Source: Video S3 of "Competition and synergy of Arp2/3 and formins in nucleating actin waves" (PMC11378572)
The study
The authors use actin waves on the ventral cortex of RBL-2H3 cells (a rat mast cell line) to study how two classes of actin nucleator, the Arp2/3 complex and formins, behave together. They image living cells by TIRF microscopy, which shows signal at or near the basal membrane, at 37 °C.

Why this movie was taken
It belongs to a series comparing truncated and point mutants of the formin FMNL1 with Arp3. This cell co-expresses GFP-FMNL1CT, a C-terminal fragment (about residues 612-1094) that keeps the FH2 and DAD regions but lacks the N-terminal GTPase-binding domain, and mCherry-Arp3, a marker of the Arp2/3 complex. Left: whole cell, merged (FMNL1CT green, Arp3 magenta, overlap white), with a yellow dashed box. Right: the boxed region enlarged as GFP-FMNL1CT alone, mCherry-Arp3 alone (both inverted greyscale, darker means more signal) and merge. One frame every 3 s, played at 18x real time; clock in seconds. Scale bars 10 µm.

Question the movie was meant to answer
Without its GTPase-binding domain, does FMNL1 still appear at the cortex, in what form, and how does it relate to Arp3 in space and time?

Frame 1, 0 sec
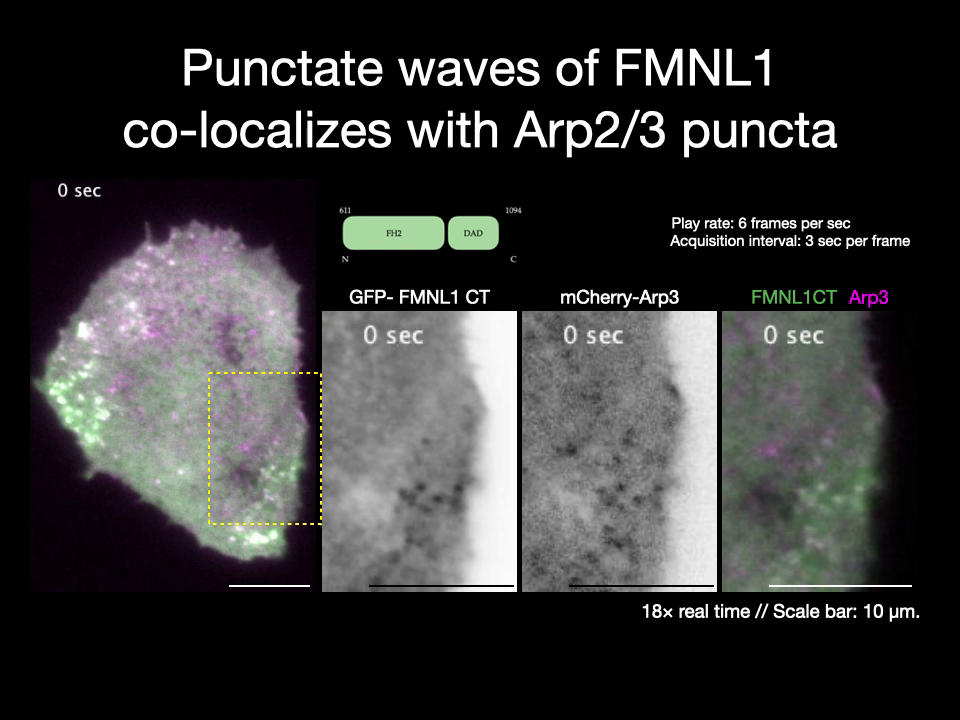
The ventral cortex of this mast cell is an excitable actin system: in RBL cells, Cdc42, membrane-curving F-BAR proteins and N-WASP can switch on locally, recruit actin and be switched off again, so assembly sweeps across the membrane as waves (PMC5762918). Arp2/3 builds branches off existing filaments, whereas formin FH2 dimers nucleate and elongate unbranched ones. Full-length FMNL formins are normally held inactive by their N-terminal half binding the DAD, and Cdc42 binding is thought to release them, while the N-terminal half also helps bind the membrane (PMC4432619, mostly FMNL2). FMNL1CT lacks that half, so the test is whether the FH2-DAD end can find the cortex by itself, perhaps through actin ends or other partners, and whether it follows Arp3.

Already, FMNL1CT is not merely diffuse: over a cytosolic haze it concentrates in discrete puncta, grouped in patches near the cell margin. Many puncta in the brightest patches also carry Arp3, although at the tip opposite the box the balance is shifted toward FMNL1CT. Other Arp3 puncta, including those deeper in the boxed cortex, have little FMNL1CT. The boxed region holds one FMNL1CT cluster beside the edge, amid a wider scatter of Arp3 puncta. The patches may be wavefronts caught mid-passage, but one frame cannot show whether they travel, or which nucleator arrives first.

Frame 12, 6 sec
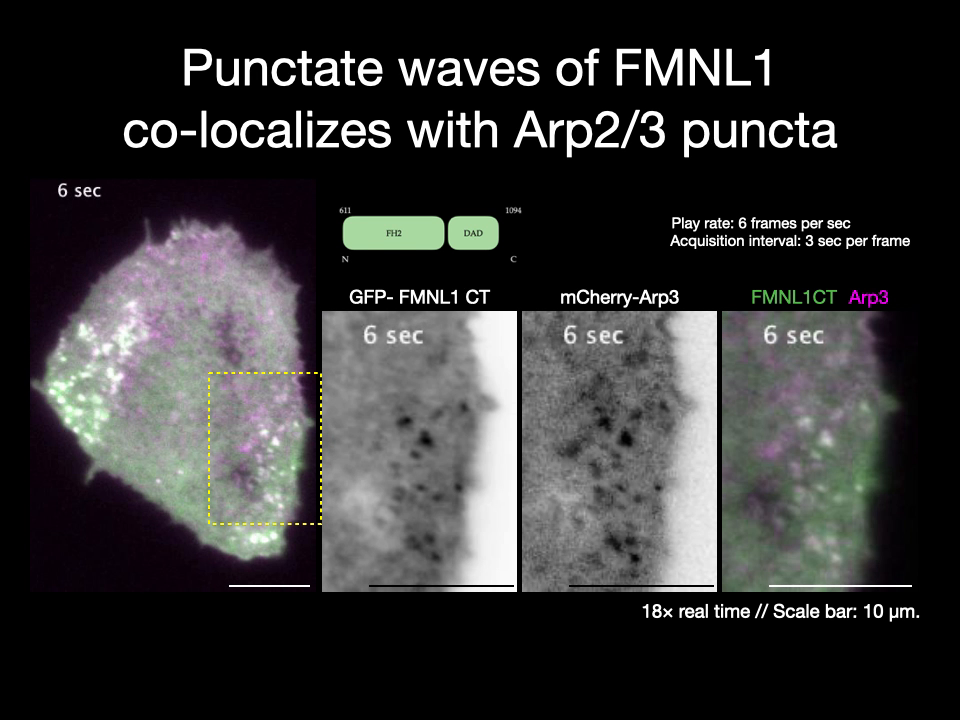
The FMNL1CT patch in the box behaves like a travelling wave that spreads by switching on new sites rather than by sliding puncta. Over 6 s, FMNL1CT assembles a few micrometres farther along the margin; a punctum barely detectable at the start grows in place, and neighbours join it. Meanwhile the original band weakens, although a group behind it strengthens, so the front is ragged. This supports reading the patches as wavefronts.

Arp3 builds up at the same new sites, and the strongest puncta match closely. Some Arp3 clusters deeper in the cortex and farther ahead still have little FMNL1CT, hinting that Arp3 leads, but others gain both within one 3 s interval, so order is unresolved. On the opposite side of the cell, shared puncta also spread, with an Arp3-rich fringe toward the interior.

The FH2-DAD end therefore joins moving assembly sites without the GTPase-binding domain, perhaps by binding filament ends near Arp2/3 branches; pairing with endogenous FMNL1 is another possibility.

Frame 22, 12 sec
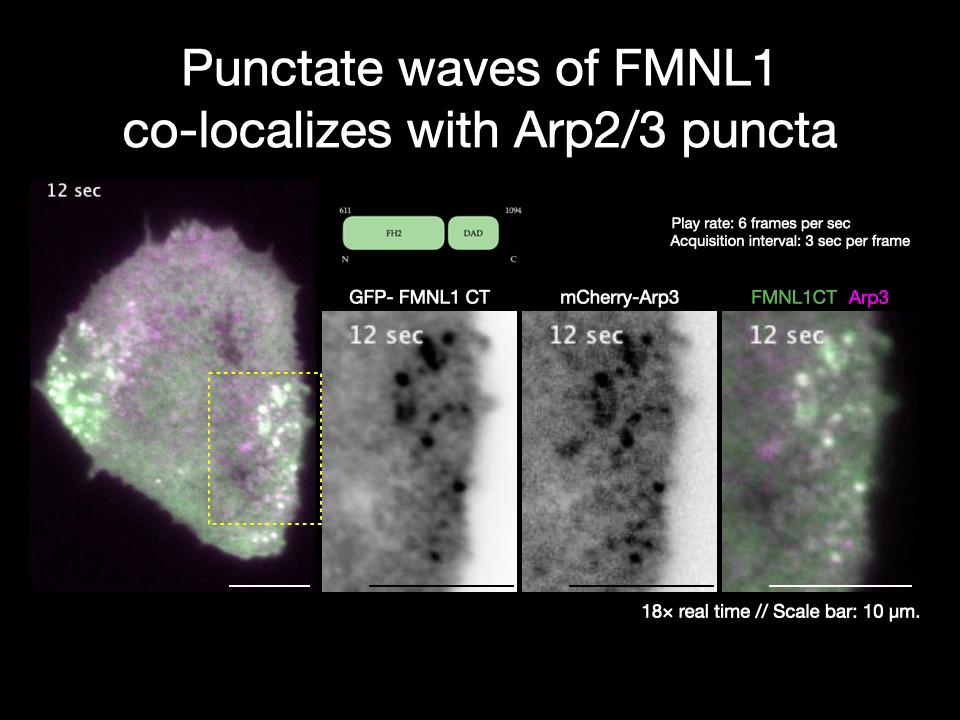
The FMNL1CT wave runs on along the margin, away from the lower cell tip, switching on a new set of sites up to about 5 µm beyond the previous front. Most appear within one 3 s interval and then strengthen in place, which fits local recruitment of FMNL1CT from the cytosol better than sliding of existing puncta.

Arp3 had already formed faint, fuzzy clusters at several of these sites at 6 s, when FMNL1CT was barely above the haze; both then condense together. This strengthens the case that Arp3 arrives first, and Arp2/3 branches probably provide filament ends that FH2 can bind. Arp3 is not sufficient, though: an elongated cluster deeper in the cortex still lacks FMNL1CT.

The margin beside the farthest new sites pushes out by almost 1 µm over these 6 s, probably driven by new actin, though actin itself is not labelled.

Behind the front, most FMNL1CT puncta fade while Arp3 puncta remain, so FMNL1CT seems to leave first there. On the opposite side, the inner shared puncta also dim, leaving Arp3-rich cortex, so the interior fringe noted earlier may partly be a trailing edge. One shared punctum at the margin instead grows, showing that sites have individual lifetimes.

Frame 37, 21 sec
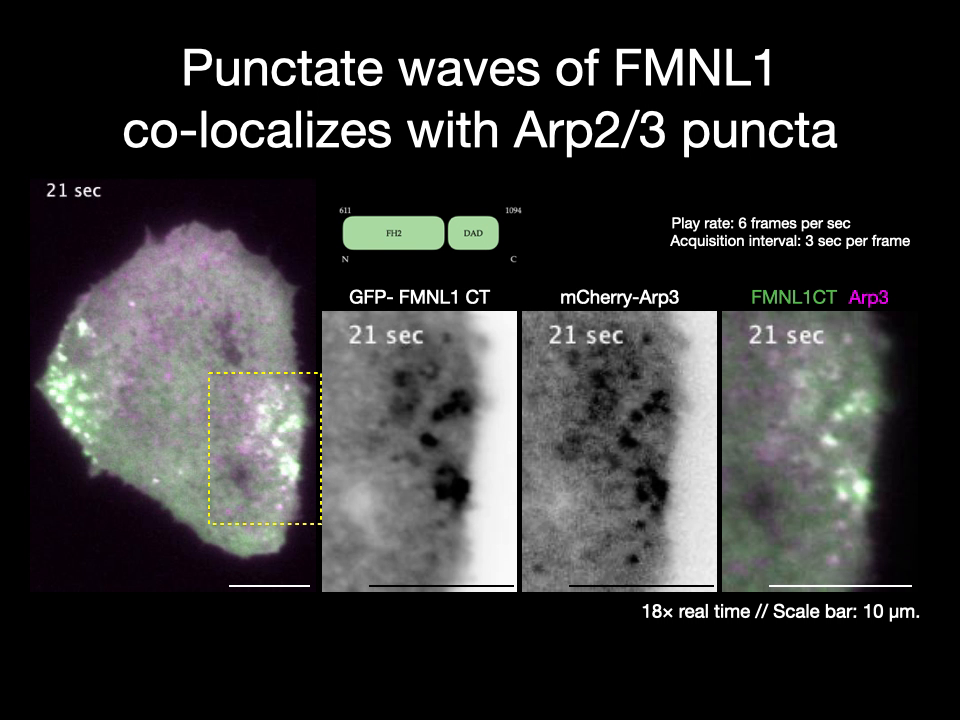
The active zone in the box shifts rather than simply advancing: the sites farthest from the lower cell tip switch off while two groups closer to the margin build up. The single shared punctum at the margin gains neighbours by 18 s and is a dense cluster by 21 s, and a row of weak puncta behind it strengthens in place. FMNL1CT and Arp3 rise at these sites within the same one or two intervals, so they do not settle the order.

Disassembly is clearer. FMNL1CT fades from the farthest puncta, lit at 12 s, while several Arp3 puncta there persist, supporting earlier FMNL1CT loss; the older inner sites also keep diffuse Arp3 as FMNL1CT dims. FH2 ends may detach or be capped while branches remain. The deep Arp3 cluster weakens without ever gaining clear FMNL1CT, so Arp2/3 can apparently assemble and disperse without it.

The run along the margin therefore does not continue steadily: its leading sites are short-lived, and growth resumes behind them, back toward the lower tip. Across the cell, shared puncta retreat to the margin.

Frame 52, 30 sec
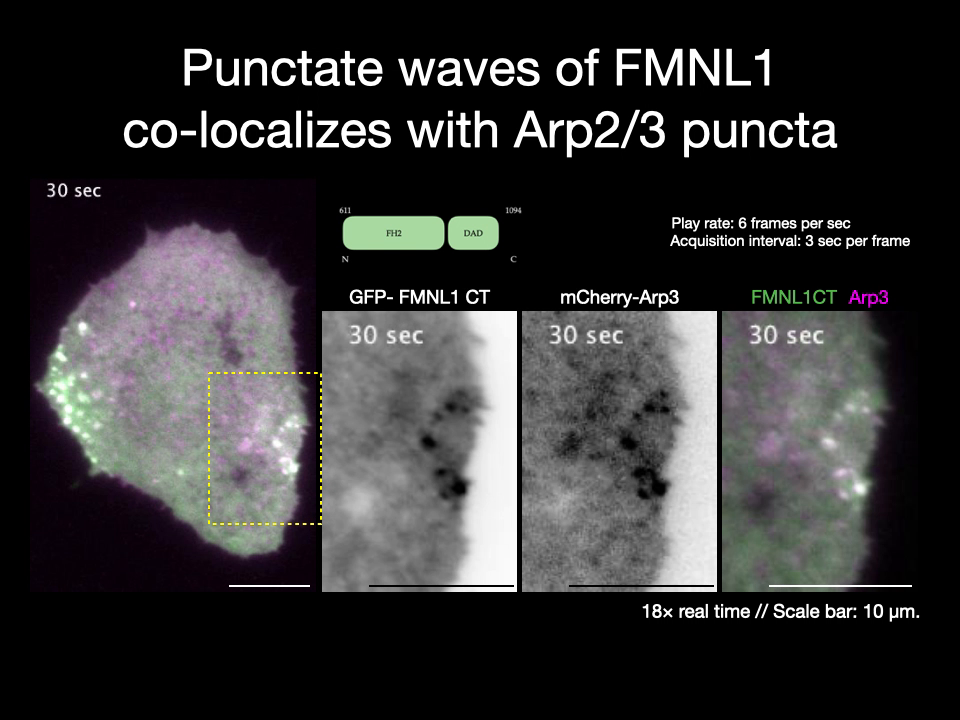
The boxed wave is now mostly switching off, and FMNL1CT leads the exit. The dense cluster at the margin peaks around 24 s, then thins from its inner side: by 30 s FMNL1CT is strongest in a punctum at the cell edge, while Arp3 still marks much of the cluster. At the older inner sites FMNL1CT sinks into the haze, leaving a diffuse Arp3 band. This strengthens the case for earlier FMNL1CT loss; FH2 dimers probably detach or are displaced by capping while Arp2/3 branches await debranching.

Arp3 eventually leaves too, as its puncta farthest along the margin almost vanish. The isolated shared punctum behind the margin persists with both proteins, so lifetimes vary between sites.

Deeper in the cortex, an Arp3 patch becomes more distinct by 24 s and remains without matching FMNL1CT, so the decline noted there at 21 s was not final. Across the cell, shared puncta persist at the margin, so the shutdown is local.

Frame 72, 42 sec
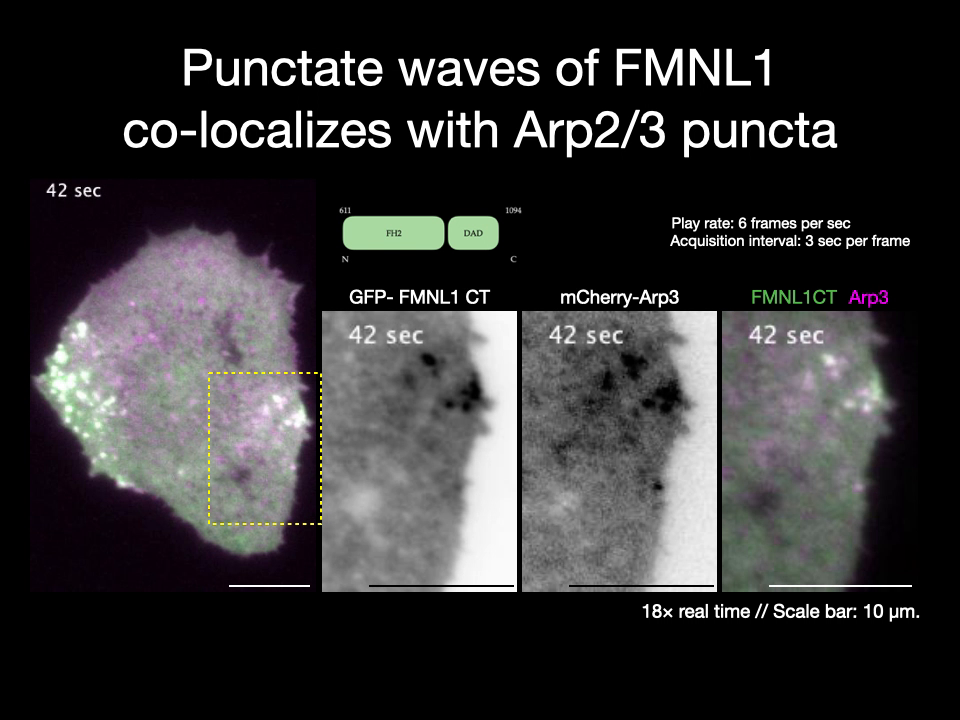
The boxed cortex finishes one round of assembly and ignites another, and the new round gives the clearest sign so far that Arp3 arrives first. FMNL1CT drains from the marginal cluster and the isolated shared punctum between 33 and 39 s. Arp3 outlasts it slightly, as diffuse signal at the isolated site and as a small punctum at the edge that is still there at 42 s, again fitting earlier formin release.

About 6 µm farther from the lower cell tip along the margin, Arp3 gathers into a denser cluster by 39 s while FMNL1CT marks only a few of its puncta. By 42 s FMNL1CT fills much of that cluster. A site deeper in the cortex follows the same sequence: Arp3 puncta first, then a strong shared punctum. The lead is at most about one 3 s interval, so Arp3-nucleated branches probably supply ends for FH2. A neighbouring Arp3 punctum gains little FMNL1CT.

Across the cell, shared puncta strengthen and spread inward again, reversing their retreat. Both zones thus re-excite, probably after recovering from local inhibition.

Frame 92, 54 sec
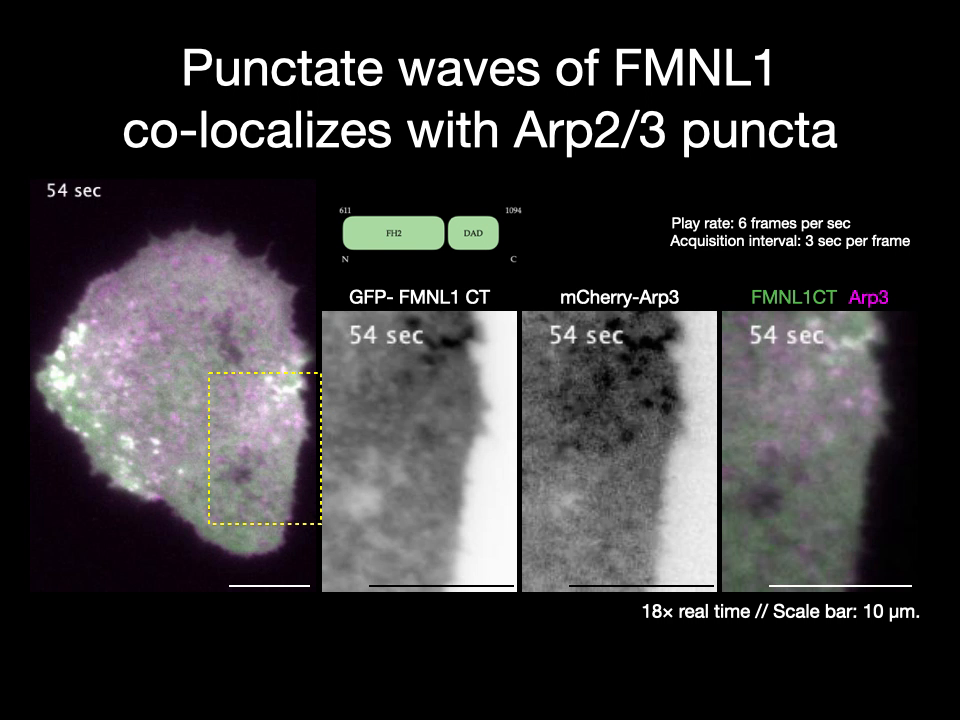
The second wave travels along the margin away from the lower cell tip, the same way as the first front's initial run, and now separates the two nucleators clearly. At 42 s FMNL1CT marked only one punctum of a wider inner Arp3 cluster; by 45 s it fills that cluster, again following Arp3 by about one interval. New shared sites then ignite farther on and closer to the margin, merging into a band roughly 4 µm from the first marginal cluster by 51 s that thins by 54 s. New FMNL1CT sites advance at roughly 0.3 µm/s. The repeated direction suggests a standing bias in which cortex is ready to fire, perhaps because the zone nearer the tip is still recovering.

Behind this front, FMNL1CT fades from the marginal cluster between 45 and 51 s, yet Arp3 persists there at 54 s, shrunken into a few puncta. This is the strongest evidence yet for earlier formin loss. A broad field of Arp3 puncta also develops deeper in the cortex with only faint FMNL1CT, so Arp3 is again not sufficient to recruit it; perhaps those filament ends are capped or too few.

Across the cell, shared puncta extend farther along the margin while older ones dim, leaving Arp3-rich cortex inward.

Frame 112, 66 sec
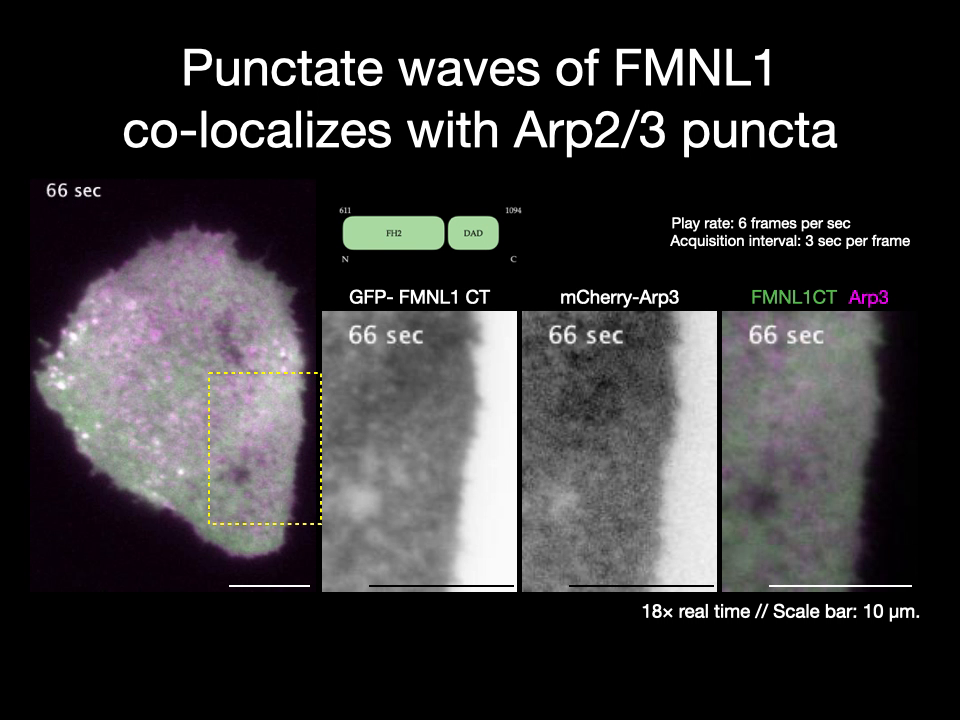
The boxed cortex completes its second round and returns to near rest, with the formin again leaving first. FMNL1CT at the last shared band by the margin collapses from 54 to 57 s and is down to haze by 60 s. Arp3 keeps distinct puncta there through 57 s and a few at 60 s, then softens into diffuse signal. Two rounds with this order make chance less likely; FH2 release or capping followed by slower debranching fits.

The deeper field of Arp3 puncta also blurs and fades without gaining clear FMNL1CT, although a weak patch survives at 66 s. Arp2/3 sites can therefore run their course without visibly recruiting this fragment.

As both nucleators leave, the margin beside them pulls in by about 0.5 µm and loses its small bulge, probably because actin no longer supports it.

A few shared puncta light up along the margin beyond the box, so the wave has probably moved on. Across the cell, the dense cluster thins to scattered shared puncta.

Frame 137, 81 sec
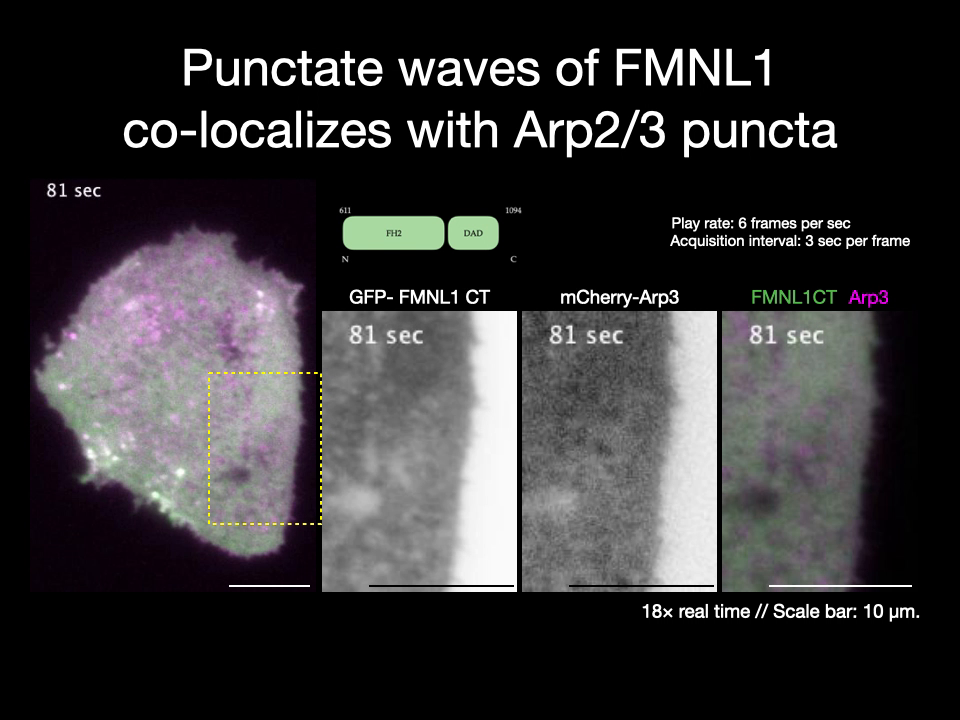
The boxed cortex stays at rest for this interval, so it seems to be recovering from local inhibition while excitable patches elsewhere fire. FMNL1CT there remains a haze without strong puncta, and the Arp3 patch left at 66 s fades further. The fragment is still available, since it enters new sites across the cell.

On the opposite side, the upper cluster of shared puncta dwindles as a new one ignites farther along the margin. It is dense by 72–75 s, and shared signal then extends along the edge by 81 s. The adjacent margin becomes ragged with small protrusions, probably pushed by the new actin.

Beyond the box, the shared puncta noted at 66 s fade by about 72 s, so a continuous onward wave is doubtful. About 7 µm farther along, Arp3-rich signal and a small ruffle at 78 s precede a bright shared cluster at 81 s, again consistent with Arp3 first. Inner Arp3 clusters on the other side of the upper cortex also strengthen, mostly with little FMNL1CT.

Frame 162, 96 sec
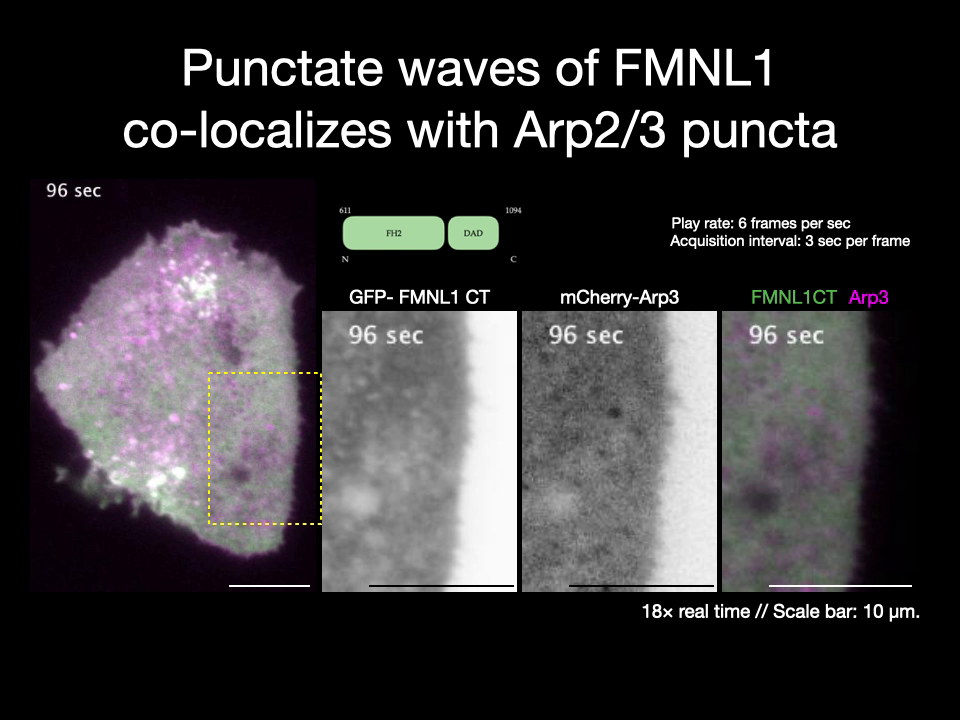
The excitable cortex now fires deep under the cell as well as at the edge, and FMNL1CT joins there too. The marginal cluster seen at 81 s peaks around 84 s and fades by 90 s. At 93 s a group of Arp3-rich puncta, some already shared, appears roughly 8 µm inward, and by 96 s FMNL1CT fills it, making a dense shared cluster about 5 µm across. The formin's fast late rise again fits Arp3 first. Whether the marginal wave ran inward or this site ignited independently is unclear.

The neighbouring inner Arp3 cluster gains only an isolated strongly shared punctum around 87 s, so depth alone does not exclude FMNL1CT; local filament-end supply or capping probably matters.

On the opposite margin, shared assembly shifts along the edge, becoming intense by 90 s as its older end dims, while the adjacent edge throws out irregular protrusions.

The boxed cortex remains largely quiet: Arp3 forms one distinct punctum by 96 s without matching FMNL1CT.

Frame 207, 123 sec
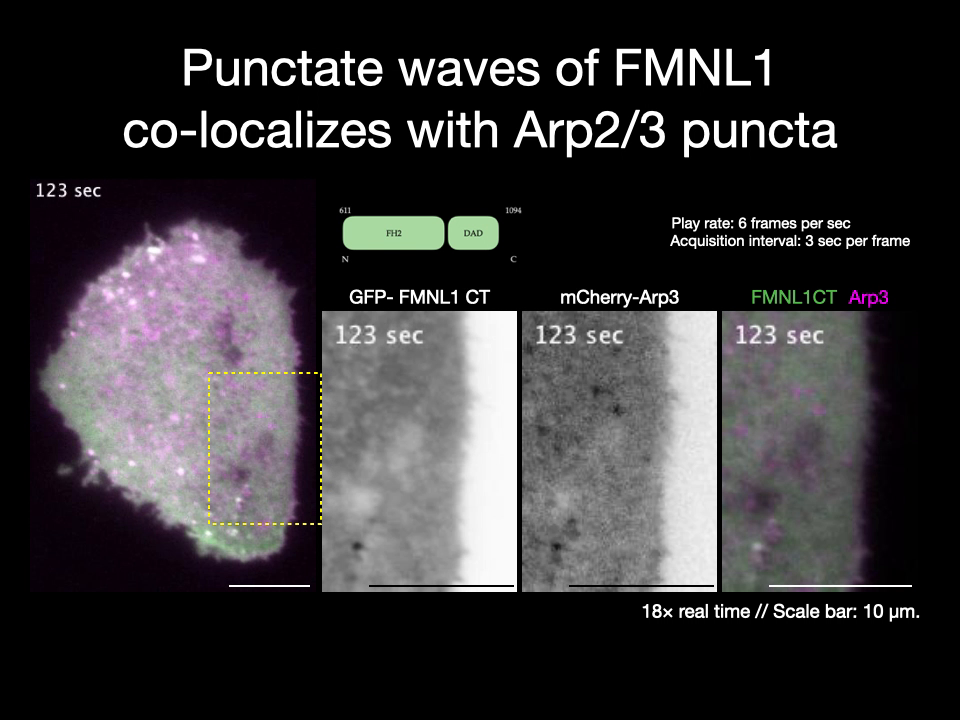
The two strong active zones run down, and excitability passes to new sites at the margin. The deep upper cluster stays bright at 99 s, with shared puncta now spreading toward the edge, but has largely collapsed by 105 s, leaving Arp3-rich puncta. A compact shared cluster then forms at the upper margin by 114 s, and another group lights up along the adjoining edge by 123 s. Assembly may have travelled outward, but the sites are discontinuous, so separate ignition remains possible.

On the opposite margin, the intense band breaks into scattered shared puncta by 108 s, then dims. By 123 s the edge farther along carries shared puncta and a diffuse FMNL1CT-rich rim, perhaps formin on unbranched actin, though closer membrane contact in TIRF could also contribute.

In the box, Arp3 puncta strengthen by 114–117 s without matching FMNL1CT. Deeper in, one FMNL1CT punctum coinciding with Arp3 is visible at 108 s and strong at 123 s, while its Arp3 neighbours recruit little. Recruitment is thus decided punctum by punctum, probably by available filament ends.

